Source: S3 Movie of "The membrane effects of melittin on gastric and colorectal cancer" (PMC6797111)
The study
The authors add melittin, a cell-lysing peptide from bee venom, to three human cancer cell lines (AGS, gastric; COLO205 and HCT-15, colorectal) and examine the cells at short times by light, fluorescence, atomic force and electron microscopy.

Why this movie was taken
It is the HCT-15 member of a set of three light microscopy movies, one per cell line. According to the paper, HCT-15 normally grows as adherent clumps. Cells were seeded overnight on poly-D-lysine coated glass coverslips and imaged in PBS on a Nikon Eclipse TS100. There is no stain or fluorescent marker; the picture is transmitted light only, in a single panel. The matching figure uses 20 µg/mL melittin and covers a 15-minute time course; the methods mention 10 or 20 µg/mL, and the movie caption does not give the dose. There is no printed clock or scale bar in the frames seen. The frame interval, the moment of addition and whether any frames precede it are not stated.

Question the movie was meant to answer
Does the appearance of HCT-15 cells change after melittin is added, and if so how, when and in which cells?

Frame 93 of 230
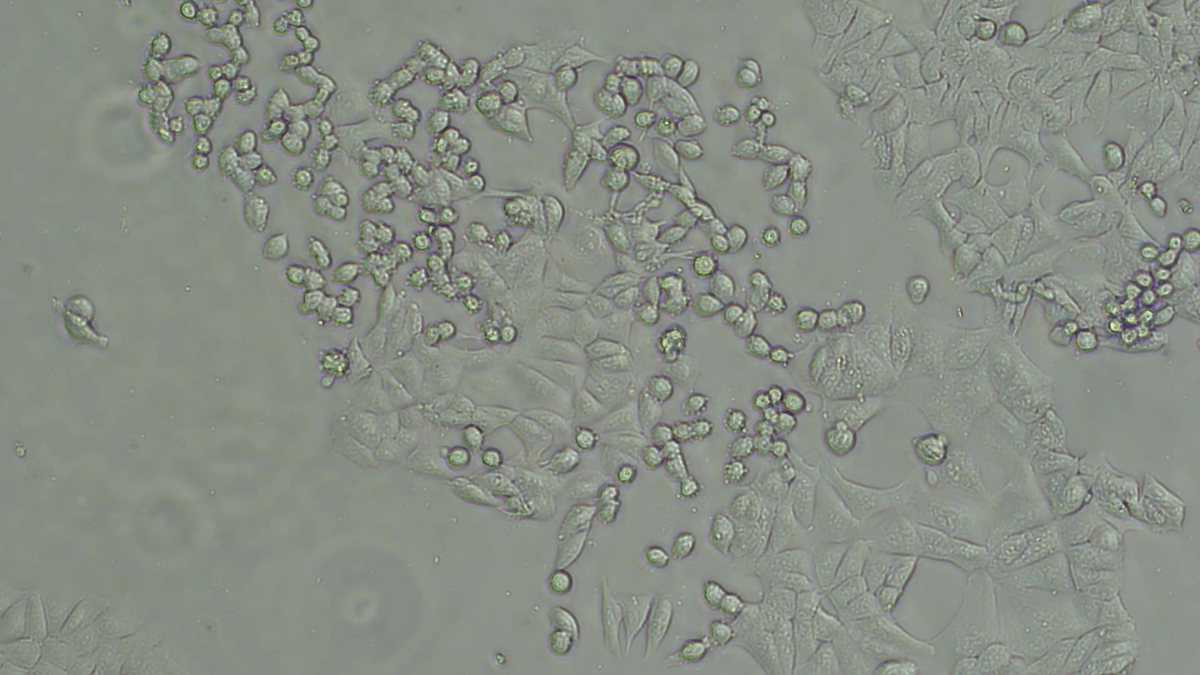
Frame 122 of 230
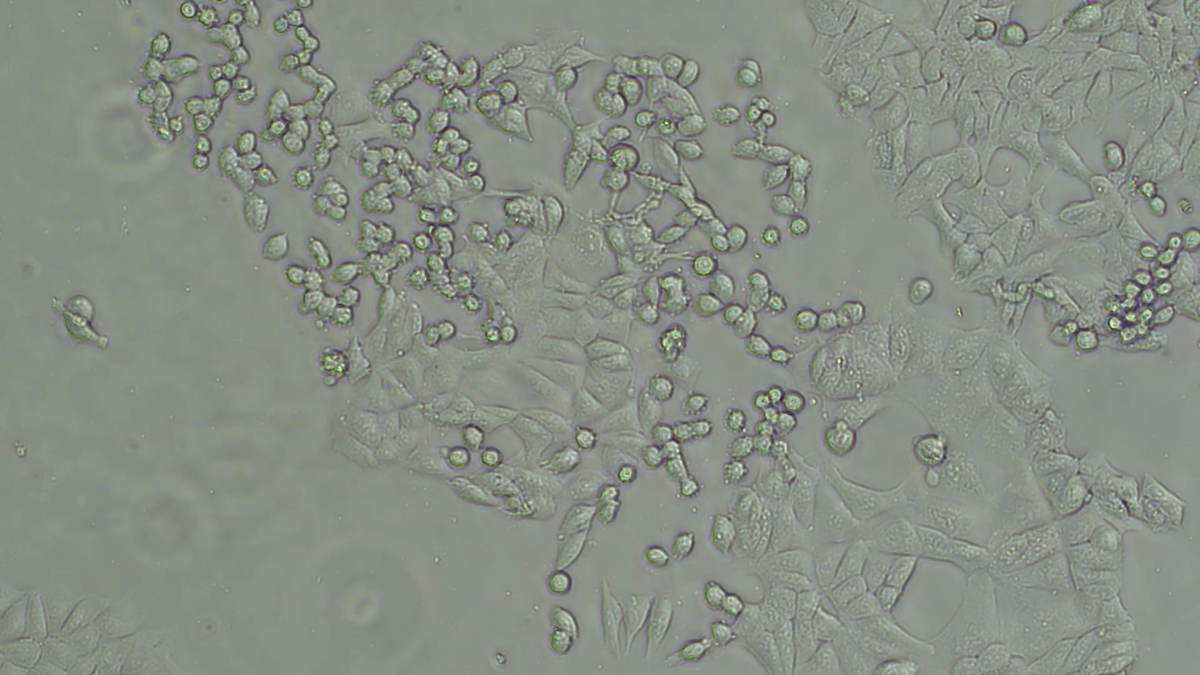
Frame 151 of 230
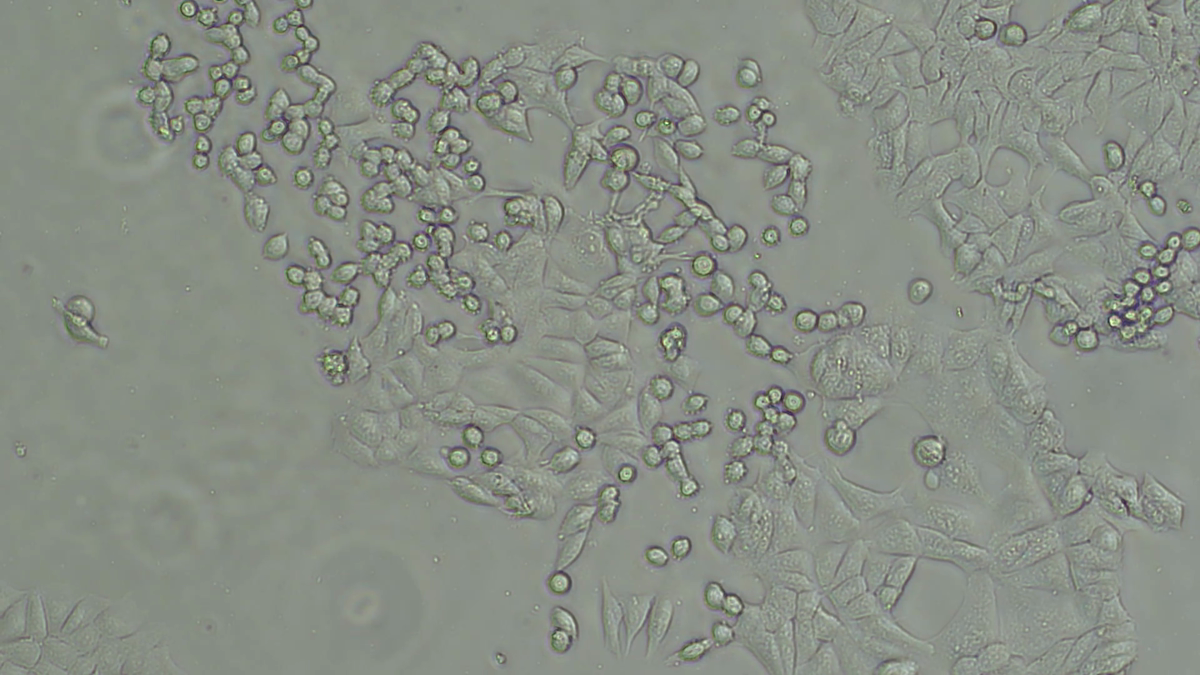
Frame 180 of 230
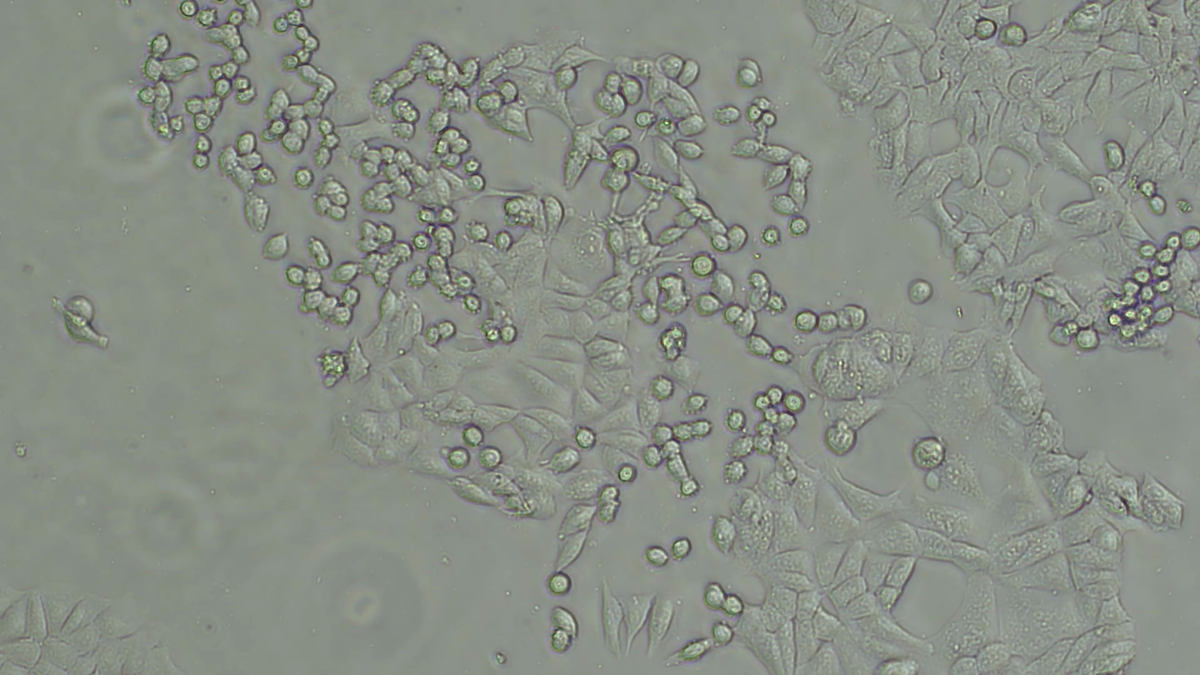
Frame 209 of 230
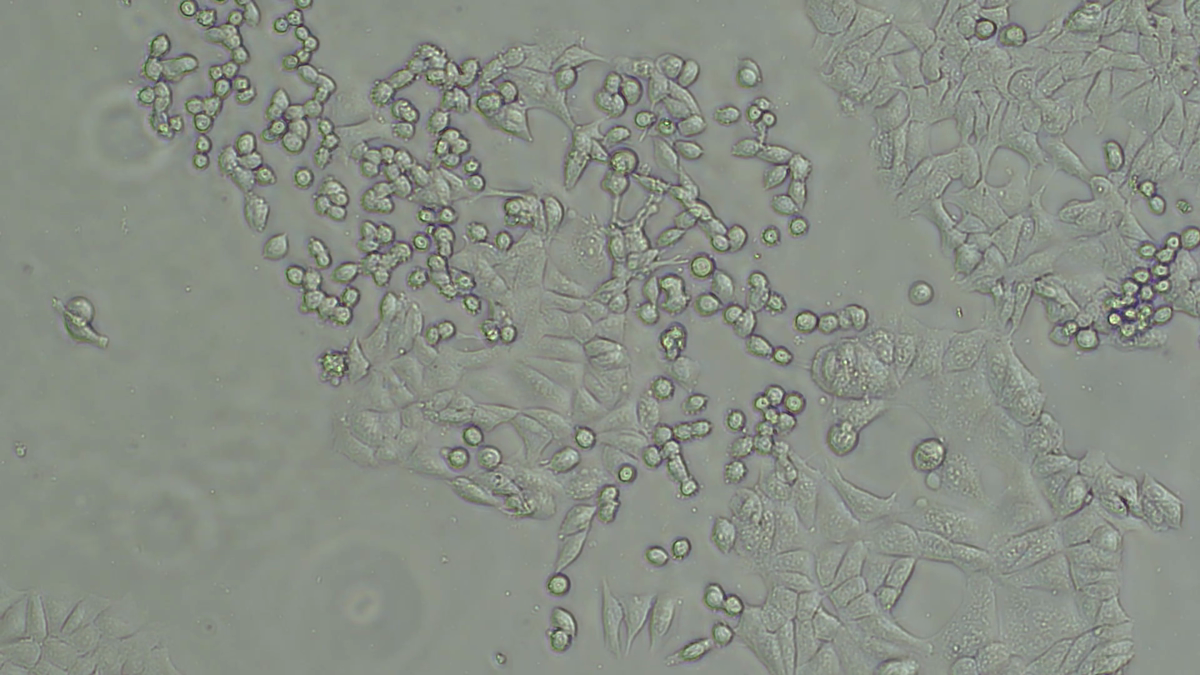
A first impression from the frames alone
Neighbours diverge: one spread group contracts into struts while the adjoining flat cell stays spread and becomes transparent. The frames show the group draw in to narrow strands and leave bare glass. The flat cell beside it keeps its footprint, while its nucleus, probable nucleoli and surrounding granules become conspicuous. Active contraction needs ATP and working actomyosin. My inference is that the contracting cells may still be energetically competent late in the movie, while the still, transparent cell may be the permeabilised one. If so, stillness rather than movement could mark lethal leakage in HCT-15, and a reading based on shape would rank the damage backwards. Stretching of the flat cell by its neighbours is a competing explanation for the clearer nucleus.

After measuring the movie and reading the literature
Granular cells may retract or stay put
After bee-venom peptide, one patch of spread colon cancer cells pulls in while the nucleus of the flat cell next to it becomes more distinct, but the retracting cells turn granular too and the flat cell is also dragged, so this unstained movie gives no support for sorting leaky cells from intact ones by whether they move.

Melittin opens membranes. The question was whether two touching HCT-15 areas respond oppositely: one contracting because it is still alive, the other still and see-through because it has leaked. The decisive tests (dye entry, ATP, myosin, a saline control) are absent, so leakage and the motor of retraction are untested.

The basic events are real, in one group and one flat cell. The group withdraws: one edge moves 22 px, another about 33 px, leaving struts. In the flat cell beside it, nucleus, nucleoli and granules sharpen, fine contrast rising from 6.1 to 10.8, half by frame 98, while its periphery and empty glass stay level. Lighting and focus steps come earlier.

The contrast between the neighbours is weaker than described. The flat cell's shared border slides about 12 px and its nucleus point moves 6.4 px; it does not brighten. The retracting cells turn more granular too.

Across the field, 12 of 49 granulating spots move at least 5 px and 27 of 49 move less than 3 px. Movement therefore does not sort granular from non-granular cells. If anything, granulating places move more often (28.5% against 6.0% of grid nodes), and texture gain goes with displacement (rho 0.39, block interval 0.20-0.54), where the first reader's idea predicts the reverse. One cell near x=900, y=350 plainly does both.

Several results limit my own reading. Most granulating spots barely move. Only 4 of 49 move and granulate within 24 frames of each other; the flat cell is not one of them, since its nucleus sharpens (half at 97) long before it is dragged (half at 169). The link with contraction is absent in the right half alone (rho -0.10). Rounding itself adds contrast. The onset match between the group and the flat nucleus is a single pair and could be coincidence.

Stretching is a possible but weaker cause: sharpening is largely done when displacement is only 1-2 px.

The paper already reports that HCT-15 edge cells shrink and roughen, that granulation occurs, and that death is staggered. Its 0% viability at 15 minutes comes from other samples with 45 more minutes of staining, so it cannot time death here. Pore-forming toxins can trigger myosin II-dependent remodelling as membranes leak, so retraction need not mean an intact cell.

What remains is modest: granulation occurs with or without retraction. Dye entry imaged together with actin would show which cells leak first.

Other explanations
1) First reader's reading, contracting cells intact and energised, still cell permeabilised (about 0.15). For: slow sustained retraction; most granulating spots are still (27/49); HCT-15 deaths are staggered, with 51% viable after 1 min at 20 ug/mL and 4% after 4 h in clump centres. Against: retracting cells granulate too, movement and granulation correlate positively, not negatively, the flat cell is displaced. Retraction need not mean an intact membrane: perfringolysin pores cause myosin II- and calcium-dependent remodelling alongside propidium entry. Untested directly.
2) Stretching clears the flat nucleus (about 0.15 as main cause). For: onset coincides with neighbour's retraction. Against: most texture gain is at frames 86-120, displacement then only 1-2 px; contrast plateaus while displacement keeps growing; other flat nuclei sharpen at unrelated times (steepest at frames 20, 51, 152, 179).
3) Focus or illumination artefact (about 0.03). For: steps at 4-7, slow global contrast rise. Against: rise is local; periphery and glass stay level.
4) Unrelated coincidence of two staggered events (about 0.07): half-rise frames over the field range widely (quartiles 61, 85, 133), so agreement in one pair is weak evidence of a link.
Active myosin against passive recoil is a sub-question of every reading and cannot be separated here.

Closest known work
Nearest, opened: PMC6797111 (source), same movie; already reports HCT-15 edge shrinkage, roughening, granulation and staggered death. Left as new: only the cell-by-cell description that granulation occurs with and without retraction, and its timing in this one group and flat cell.
PMC6669444 (opened, passages): perfringolysin O in HeLa/HUVEC; actomyosin remodelling requires pores, calcium influx and myosin II, with propidium entry. Same: contractile remodelling during membrane damage. Differs: other toxin, cortical bundles and blebs at sub-lytic dose, no sheet retraction.
PMC5596576 (opened, passages): melittin permeabilises macrophages (Yo-Pro, LDH); no cell-by-cell shape analysis in those passages.
PMC3210454 (abstract only): sub-lytic pneumolysin, pore-dependent astrocyte shape change. PMC5571175 (abstract only): melittin on red cells by quantitative phase imaging.

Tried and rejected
My first version claimed that retraction and granulation go together in time; the whole-field count did not support it (4 of 49 spots) and it is withdrawn. Anticorrelation of movement and granulation: not found. Contraction correlation in right half alone: absent (rho -0.10, 102 tiles). Transparency as brightness: no change. Drift, splice and focus checks. Upper-edge tracker jumped at frames 139-144. Timing a bleb to set the frame clock gave no sharp event, so the frame interval is not established. Searches for permeabilised-cell contraction and nuclear visibility in necrosis gave no closer paper.

